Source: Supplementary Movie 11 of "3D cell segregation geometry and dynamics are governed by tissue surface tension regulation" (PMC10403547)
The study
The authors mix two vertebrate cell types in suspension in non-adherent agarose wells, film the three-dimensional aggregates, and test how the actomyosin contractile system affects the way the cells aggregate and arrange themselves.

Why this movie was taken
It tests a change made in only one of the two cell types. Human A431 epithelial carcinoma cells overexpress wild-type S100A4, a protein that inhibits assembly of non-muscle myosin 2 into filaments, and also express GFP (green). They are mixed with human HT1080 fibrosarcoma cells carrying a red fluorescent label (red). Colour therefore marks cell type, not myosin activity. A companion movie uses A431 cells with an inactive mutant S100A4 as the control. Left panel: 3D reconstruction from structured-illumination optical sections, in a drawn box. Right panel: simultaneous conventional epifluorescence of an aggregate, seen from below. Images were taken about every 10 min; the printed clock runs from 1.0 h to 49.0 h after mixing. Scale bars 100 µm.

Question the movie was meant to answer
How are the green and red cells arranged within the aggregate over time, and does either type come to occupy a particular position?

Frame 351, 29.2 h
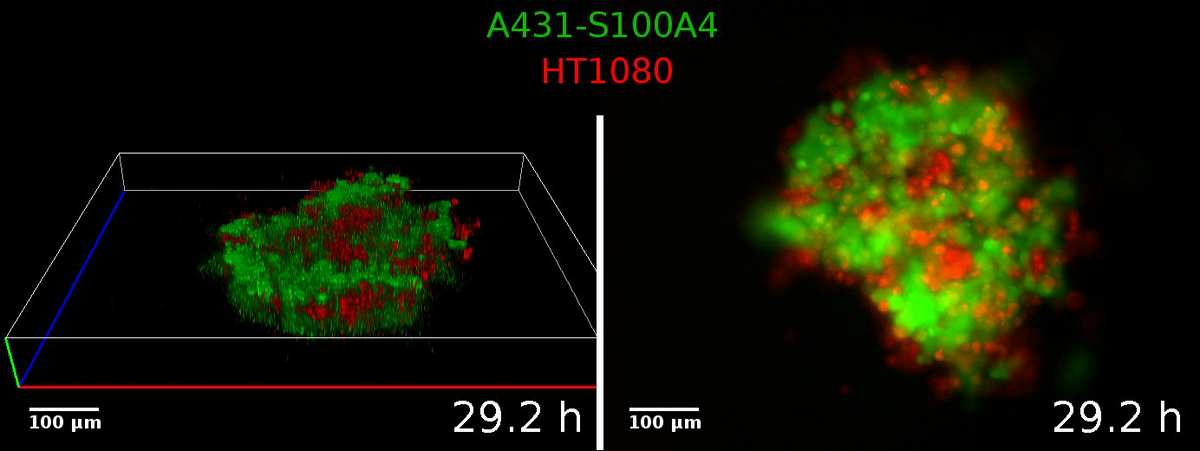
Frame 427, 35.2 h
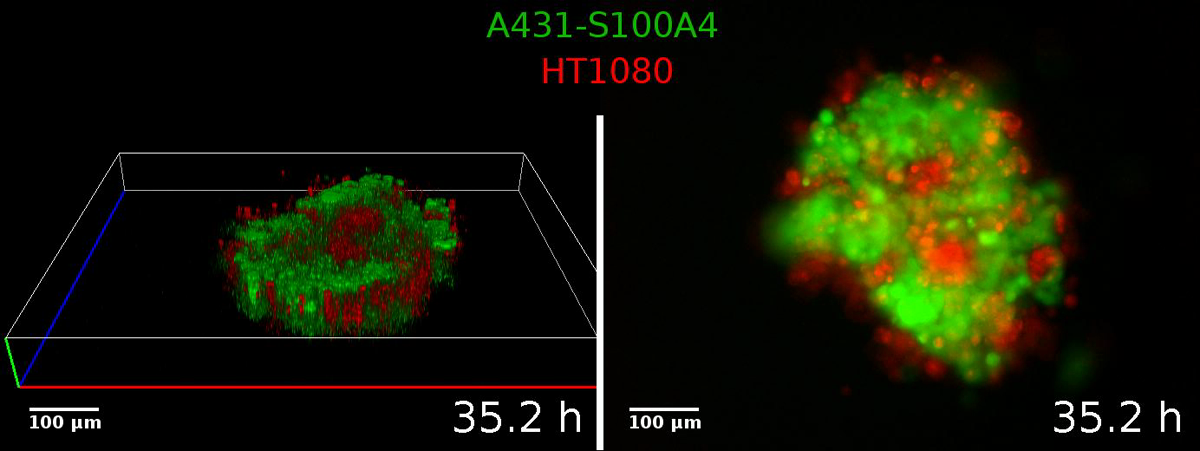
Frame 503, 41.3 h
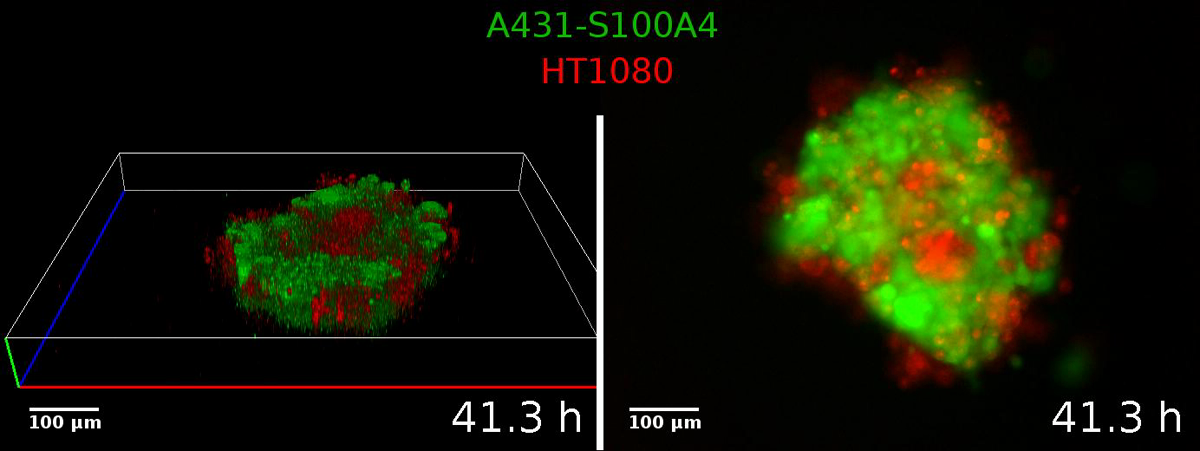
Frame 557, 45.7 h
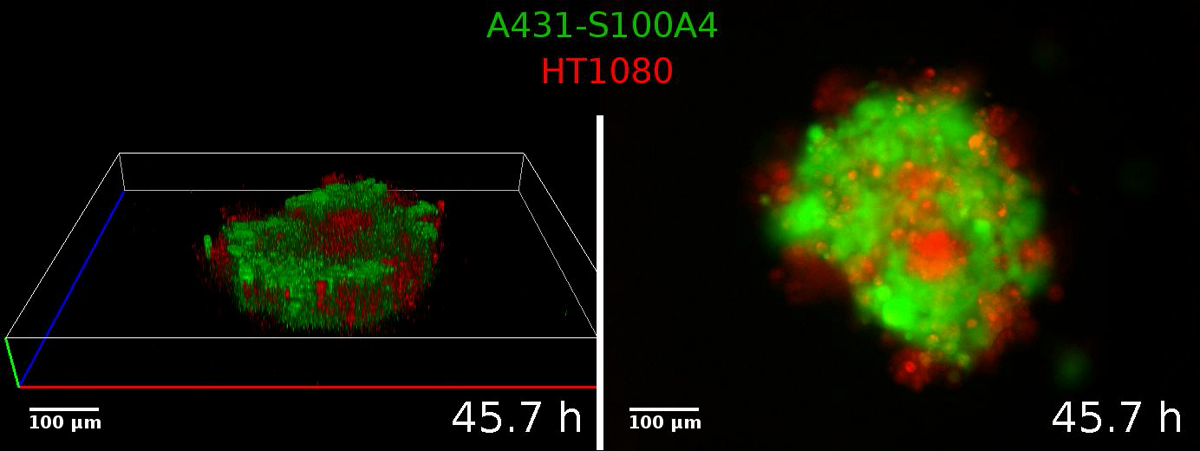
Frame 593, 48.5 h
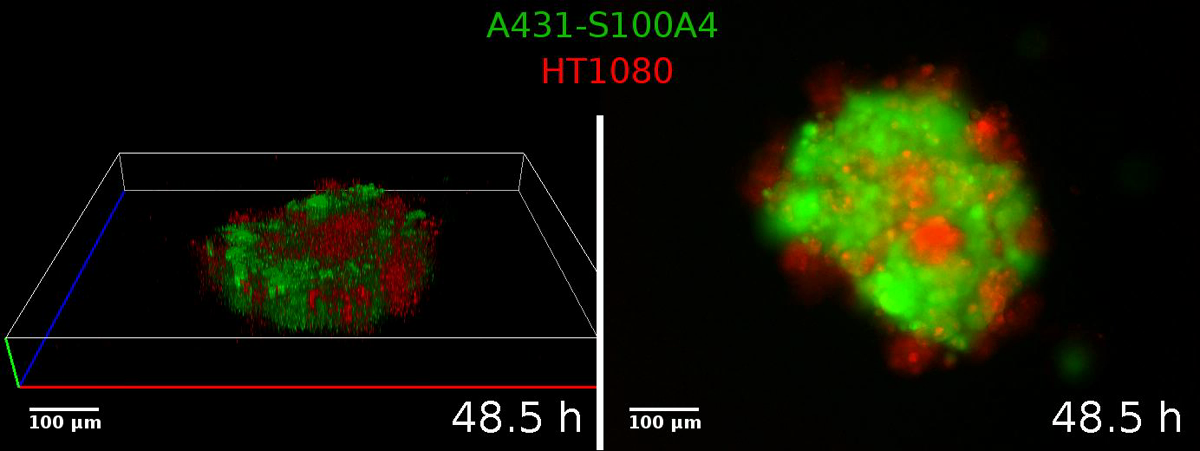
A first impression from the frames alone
HT1080 cells end up both in the middle and outside an A431 band, an arrangement that may be a ring or tube and not a core-and-shell. Seen: two central HT1080 clumps persist from about 28 h to the end from below, while HT1080 clusters occupy much of the rim and A431 tissue lies between. The 3D view also shows a central HT1080 area bordered by A431 tissue. Established: simple differential surface tension predicts one type inside and one outside, so the same type in two places points to trapping or to partial order. Inference: HT1080 cells may span the thickness, making the A431 tissue a bent ring instead of a shell. The inner HT1080 cells would then be a second surface population and not a true core. Deeper penetration of the longer-wavelength label could exaggerate the central signal in 3D.

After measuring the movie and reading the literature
Fibrosarcoma cells sit inside and outside carcinoma tissue
In the one filmed clump where carcinoma cells carry a myosin-blocking protein, fibrosarcoma cells stay in the middle but also cover much of the outer edge seen from below, so in that view the two cell types have not simply swapped places.

The decisive tests, full-depth sections and positions in several aggregates, cannot be run on these files. What follows rests on one filmed aggregate, one control movie and two stills.

The first reader's pattern is present. Seen from below, the HT1080-to-A431 ratio in Movie 11 starts nearly flat. By 28 h it is high at the rim, low in a middle band and raised in the centre, and it stays so to 49 h; the signs survive changes of mask threshold. Two enclosed HT1080 clumps over gaps in the green signal persist. The control, with the same labels but inactive S100A4, ends with a ratio falling from rim to centre and no enclosed HT1080. Movie 14, the paper's other inversion, gives a one-way inverted profile by the same measure.

At the rim, the A431 signal share drops to a third of its starting value. The paper says these cells move to the outside; at the side margin of its own example they do not. Yet the margin is not identical to the control: the HT1080 layer is thinner and covers 0.68 of sectors against 0.81. In the two stills of Supplementary Fig. 4b, HT1080 is central in 2 of 2, but one shows mostly A431 at the visible edge.

The central clumps trace back in place to before about 15 h, and the control holds similar, smaller clumps until about 28 h, then loses them. The central domain shrinks late, and green fills in over the upper clump. I therefore favour incomplete sorting with trapped HT1080 islands, at about 55%. Slow or partial inversion is the main rival. Cause is inferred.

The ring-or-tube idea cannot be settled. HT1080 looks bare on the 3D face, but so do control cores said to be engulfed. Sections are 10 um apart from a 0.3 NA lens, and Movie 7 shows a central red excess from its first drug-treated frame. The 3D profile here is not U-shaped.

Fig. 5d is this aggregate at 40 h and shows both HT1080 positions undescribed. A reviewer asked for cell distributions; the authors said this was not feasible. Transitional sorting patterns are known (PMC7788919, opened). What is new is a position measurement in one aggregate, which makes full inversion less certain without replacing it.

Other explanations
1. Partial or slow inversion (the paper's reading, incomplete), about 28%. For: central HT1080 in 3 of 3 shown S100A4 aggregates; thinner HT1080 outer layer than control; one still with mostly A431 at the visible edge. Against: in the 1 movie the rim's A431 share falls throughout, and HT1080 covers about two thirds of rim sectors.

2. Ring or tube, HT1080 spanning the thickness, about 12%. For: HT1080 looks bare on the displayed 3D face. Not a fair test: control A431 cores look equally bare though called engulfed. Green over the lower clump (0.44-0.60 of surroundings) and filling in over the upper one (0.77) may be A431 above or below, or scattered light; the filling-in speaks mildly against an open tube. Cannot tell.

3. Deeper penetration of red light as the whole cause, about 5%. For: the Movie 7 Y27632 panel, where A431 is red, has a central red excess of 2.2 at its first frame, so central red in 3D alone is not trustworthy. Against: Movie 10 has the same labels without central red at the end; clumps are discrete with green gaps; depth bias cannot make a red rim.

4. Folding as a contributor: the lower-left edge turns in at about 15.5-16 h. It explains the notch and bright green patch and could have helped enclose cells, but the red streaks precede it.

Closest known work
Nearest opened: PMC10403547 (source; keyword passages and figures). Same aggregate and images; it calls the result inversion and neither reports nor measures the HT1080 rim.
PMC7788919 (opened, keyword passages): ES cells with high and low E-cadherin show contradictory and time-changing inside/outside patterns, including partial outer layers, measured with outer-ring and inner-circle signals. Same: mixed or transitional order against simple adhesion sorting. Differs: explained by surface polarity, no myosin change.
PMC5006935 (search abstract only): commentary on Pawlizak et al. 2015, kinetic trapping of some cancer cells. Same idea of trapping; different cells and perturbation.
PMC6364585, PMC5537356 (search abstracts only): models and tests of tension and adhesion in sorting.
Krieg et al. 2008: known here only through the review file.
Left as new: the position measurement in one S100A4-A431/HT1080 aggregate, showing HT1080 enriched at both rim and centre. No paper describing this was found in 5 searches of titles and abstracts.

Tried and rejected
- The 3D face as a test of core versus surface: rejected, control cores look exposed too.
- Shell profile of the 3D panel: not U-shaped, mixed by oblique projection; it neither supports nor excludes.
- Central shell ratio alone as proof of a core: rejected, frame 1 is already 1.19.
- Depth penetration as the whole cause: rejected by Movie 10 and the red rim.
- Mask threshold as the cause of the red rim: rejected, sign holds at four thresholds, but its size falls from 2.45 to 1.61.
- Inward migration of HT1080 clumps: not supported by kymographs of tissue, though single cells were not tracked.
- Rim enrichment equal to control in all respects: rejected, only the outermost shell matches.
- Movie 12 opened by mistake, not used.

